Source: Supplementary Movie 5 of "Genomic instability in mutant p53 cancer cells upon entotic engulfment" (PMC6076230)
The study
The authors study cell-in-cell structures, in which one cell sits inside another, in cultured human cancer cells that express mutant p53 (R273H) or have had p53 knocked out by CRISPR. Differently coloured cells are mixed and followed by time-lapse microscopy.

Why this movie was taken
It is one of a set following internalised cells and their hosts after engulfment. The cells are live A431 cells in co-culture, expressing either eGFP (green) or mCherry (red). The colours only tell the two labelled populations apart; they do not report p53, cell death or cell-cycle state. Which colour carries which p53 status is not stated for this movie. The internalised cell of interest is green and its host is red; more than one round green object lies within red areas, and no label marks which is meant. Single panel, widefield fluorescence. The methods give one image every 10 min, with imaging for up to 72 h; the interval between these 18 frames is not confirmed. No clock or scale bar is printed.

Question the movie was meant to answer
What happens over time to the internalised green cell, and to the red cell around it?

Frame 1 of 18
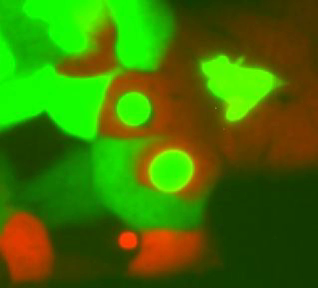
The system is a packed layer of living A431 carcinoma cells, in which some cells have ended up inside others. In entosis, the best-known route to this in epithelial cancer cells, E-cadherin contacts and RhoA/ROCK-driven actomyosin contraction let one cell push into its neighbour and come to lie in a host vacuole. From other work, the inner cell may survive, divide, escape or be killed, often by lysosomes fusing with the vacuole, while its bulk can disturb the host's division. The movie asks which fate follows here and how the host fares.

At this point two eGFP cells appear to be internalised: each is a smooth sphere ringed by mCherry cytoplasm, having lost the spread, angular shape of its eGFP neighbours. Each sphere also displaces its host's cytoplasm, for mCherry falls to near background inside it, as expected of a body embedded in the host rather than lying on top. Both retain strong cytosolic eGFP and show no sign of breaking up, though that alone does not prove they are viable. The lower host is itself cupped by a crescent-shaped eGFP cell, perhaps the start of a nested structure or simply close packing. An irregular eGFP cell with pointed protrusions overlaps mCherry cells but leaves their mCherry undiminished, so it is probably spread over or under them rather than inside. Widefield imaging cannot show whether the two vacuoles are fully sealed.

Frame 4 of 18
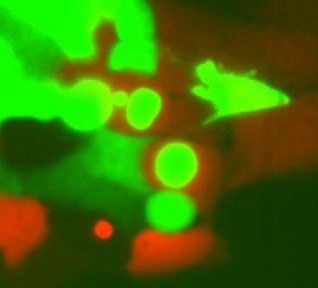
The upper internalised cell is alive and mechanically active. Its sphere indents, throws out blunt lobes in several directions, then rounds up again, all within mCherry cytoplasm. Such reshaping probably reflects actomyosin-driven cortical contraction and blebbing, perhaps as the cell pushes against its vacuole. A small eGFP sphere now lies beside it, where a lobe had projected; this may be a pinched-off bleb or one still joined out of focus. The cell has not escaped, and retained eGFP argues against gross lysis. The lower inner cell stays a quiet sphere. Both hosts keep their mCherry and have not divided.

Around them, an eGFP neighbour above rounded, was replaced by two smaller bodies and re-spread, consistent with division. The neighbour beside the upper host has also rounded against it, through mitosis or early invasion. The eGFP crescent has resolved into a spread part and a rounded one, probably two cells, which weakens my earlier suggestion of nesting.

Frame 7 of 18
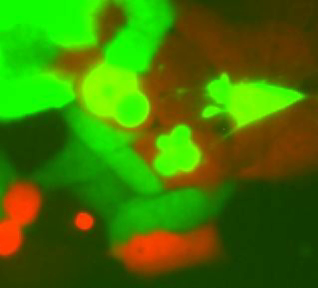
The lower internalised cell, until now a quiet sphere, has begun vigorous reshaping: it splits into three lobes, draws into one large body with two smaller ones, then becomes a four-lobed cluster. Changing lobe size and number favour contractile blebbing, probably actomyosin-driven, but early apoptotic fragmentation or division inside the host remain possible. It keeps its eGFP, so gross lysis or digestion has not occurred. Its host stays intact and undivided.

The upper inner cell has calmed into a smooth sphere. Its small satellite persists: eGFP overlap hides it, but a small pocket that excludes mCherry stays beside the sphere, so a pinched-off piece probably sits in the host cytoplasm. The large rounded neighbour has left the eGFP cell beside it and now lies across this host. Unlike the inner sphere, it does not displace host cytoplasm, since mCherry is as strong through it as in the bare host. It has therefore most likely rounded up over or under the host, and the mCherry around it is the host's own margin, not a sign of a second engulfment.

Free neighbours divide normally: two eGFP cells and one mCherry cell round up and yield pairs. The rounded part of the former crescent was therefore a mitotic cell.

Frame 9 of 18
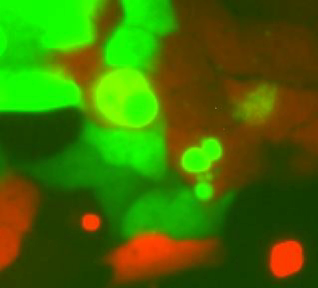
The lower internalised cell is breaking apart inside its host, and unequal fragmentation suggests an apoptosis-like death. Its lobed body has separated into three large eGFP spheres with tiny ones beside them, and the pieces then shift and regroup; the tiny ones are now faint. This weakens my earlier preference for reversible blebbing, and such unequal pieces fit division poorly. Shape alone does not fix the mode: in other A431 monolayers inner cells died without caspase-3 activation (PMC5624876). The large pieces keep their eGFP and still exclude mCherry, so they are probably membrane-sealed and not yet digested. The host remains spread and undivided.

The pointed eGFP cell among the mCherry cells held its shape, then within one frame was replaced by a dim, granular patch. Sudden membrane rupture with loss of cytosolic eGFP would explain this, although detachment or leaving the focal plane is possible.

At the upper host, the larger and smaller eGFP bodies now overlap within one rounded outline. Only the smaller one, and the satellite beside it, excludes mCherry; the larger has stayed round without dividing but still leaves the host's mCherry at full strength. It is therefore probably a rounded cell lying over or under the host rather than a second inner cell sharing its vacuole. The mCherry daughters have re-spread.

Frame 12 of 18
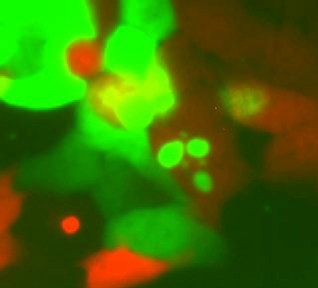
The upper host rounds up while still holding its inner sphere. Its mCherry draws into a compact body and brightens with little change in total, so the cytoplasm is being gathered, as at mitotic entry or in a strong contraction. The inner sphere is left at its edge and less distinct, and overlapping eGFP and mCherry signal hides the borders. The adjoining mCherry sphere is a separate, brighter neighbour that has rounded at the same time and keeps its own mCherry total, probably on entering mitosis.

The larger eGFP cell lying across this host has burst out of its spherical shape, most likely by renewed actomyosin contraction. It first throws out blunt lobes, then extends away from the host centre, leaving the smaller sphere still round. As it withdraws, the host's mCherry stays in place and the small eGFP satellite of the inner sphere comes back into view in the host cytoplasm, with tiny bodies beside it. This fits a cell re-spreading over or under the host better than one leaving a vacuole.

In the lower host, the three large pieces shift, cluster and separate again without merging or re-spreading, strengthening the case for death. One dims, perhaps through acid quenching, early digestion or defocus; the other two stay bright. That host remains spread and undivided.

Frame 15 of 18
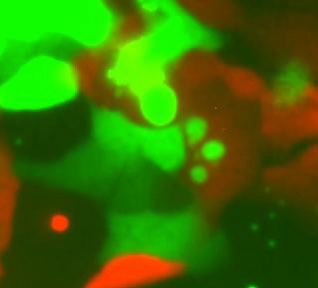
The mCherry neighbour beside the upper host divides: its mitotic sphere gives way to an elongated body that resolves into two foci of similar brightness, best read as daughters re-spreading. The upper host also leaves its compact state. Its mCherry first forms a narrow rim around the smaller eGFP sphere, separated by a gap from mCherry on the side of the dividing neighbour; one frame later the gap has closed and a broad sheet spreads beside the sphere. The host may have divided or tried to, or simply retracted and re-spread. The crowded borders do not show whose cytoplasm lies beyond the gap, so its division stays unresolved. Either way it survives, and the smaller inner cell is again smooth and bright, intact and probably internalised near the host's edge. The larger eGFP cell spreads away over or beside the host, still without displacing mCherry, and ends with knobby blebs along one margin, from motility or stress.

In the lower host, the three fragments persist without rejoining or re-spreading. A previously bright one now dims and looks uneven, while the one that dimmed earlier remains, so any degradation is slow and piecemeal, or defocus contributes. That host stays spread.

The granular remnant among the mCherry cells shifts but persists, favouring residue of a ruptured cell over simple detachment.

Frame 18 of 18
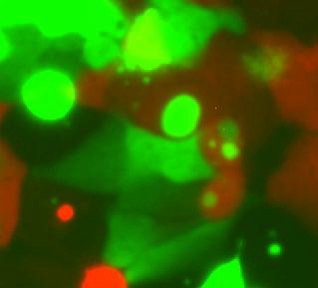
The lower host now appears to divide while still carrying the remains of its inner cell. It draws in, rounds into a compact, brightened mCherry sphere with the eGFP fragments pushed to its edges, then gives way to two joined mCherry bodies, best read as daughters in late division. One holds a bright fragment, a dim one and a tiny one; the other holds a single dim fragment. The debris therefore did not block cell division, although chromosome segregation cannot be judged here. Two fragments dim further while the third stays bright, which fits slow lysosomal degradation in separate compartments, with defocus possibly contributing.

At the upper host, the larger eGFP cell abruptly pulls away from the smaller sphere and gathers beyond the host, leaving tiny eGFP bodies, probably shed blebs. The host's mCherry was not displaced by this cell and stays continuous where it lay, so it was most likely moving over or under the host rather than escaping from it. The smaller sphere stays smooth and bright, still excludes mCherry and is now fully ringed by it, so it ends intact and apparently internalised, its viability unproven. The two daughters of the neighbouring mCherry cell now stand clearly apart. A free eGFP neighbour also rounds up, probably entering mitosis.

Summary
In this packed A431 layer, host cells carry neighbours inside them, probably in vacuoles formed by entosis-like invasion. Frame numbers give the order of events; elapsed time is unconfirmed. At frame 1, two smooth eGFP spheres sit within separate mCherry hosts, each displacing the host's mCherry. The upper sphere reshapes by frame 4, leaves a small satellite in the host, recovers, and is intact and ringed by host cytoplasm at frame 18. The lower one becomes lobed at frame 5 and separates into large and tiny pieces by frames 8–9, most likely through an apoptosis-like death. Its pieces dim unevenly over frames 10–18, consistent with slow acidification or digestion, although defocus may contribute. Its host rounds and apparently divides between frames 16 and 18, with fragments in both daughters. The upper host rounds at frame 12 and has re-spread by frame 14; whether it divided is unresolved. An mCherry neighbour that rounds beside it at frame 12 does divide. A larger eGFP cell rounds up across the upper host by frame 5, becomes motile at frame 10 and has pulled away by frame 17. It never displaces the host's mCherry, so it most likely lay over or under the host.

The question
The movie answers this partly. If the lower eGFP cell is the one intended, it blebs and fragments inside its host (frames 5–9), its remains persist and some dim (frames 10–18), and the host survives to divide, apparently sharing the debris between two daughters (frame 18). The authors' description of this movie says the internalised cell rounds and blebs after about 3 hours with the host unaffected, which fits the lower pair best; it does not state that the cell dies. The upper inner cell instead stays intact, and its host also survives, so internalisation does not have one fixed outcome here. The movie does not establish the mode of death, lysosomal digestion, the accuracy of host chromosome segregation or the role of p53. In other A431 monolayers inner cells died without signs of apoptosis (PMC5624876), so fragmentation alone is not proof of it. Displaced mCherry supports embedding of both spheres, but widefield imaging cannot show sealed vacuoles, and the final daughters are still joined.

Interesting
First, the dead cell's pieces dim at different rates: by frame 18 two are dim and one is still bright. Each may occupy its own vacuole, maturing independently. In other cell lines, vacuoles holding live cells keep a stable pH and those holding dying cells acidify (PMC7822940). I have low to moderate confidence, since focus changes could mimic this. Confocal stacks with LAMP1 and LC3 markers and a pH sensor, with and without bafilomycin, would test it.

Second, fragments pass unequally to the apparent daughters (frame 18), so one inherits a larger digestive load. I am fairly confident of the unequal distribution, but its consequences are unknown. Tracking the daughters' growth, next division and ploidy with a histone marker would show whether it matters.

Third, the host with a fragmented inner cell apparently divides, whereas the one with an intact inner cell rounds at frame 12, shows split mCherry at frame 13 and a continuous sheet at frame 14. An intact cell might obstruct cytokinesis more than debris does, but confidence is low: there is one host of each kind, and the upper host may have divided, failed to divide or never entered mitosis. Imaging many hosts with histone, membrane and FUCCI reporters, comparing intact with drug-killed inner cells, would test it.

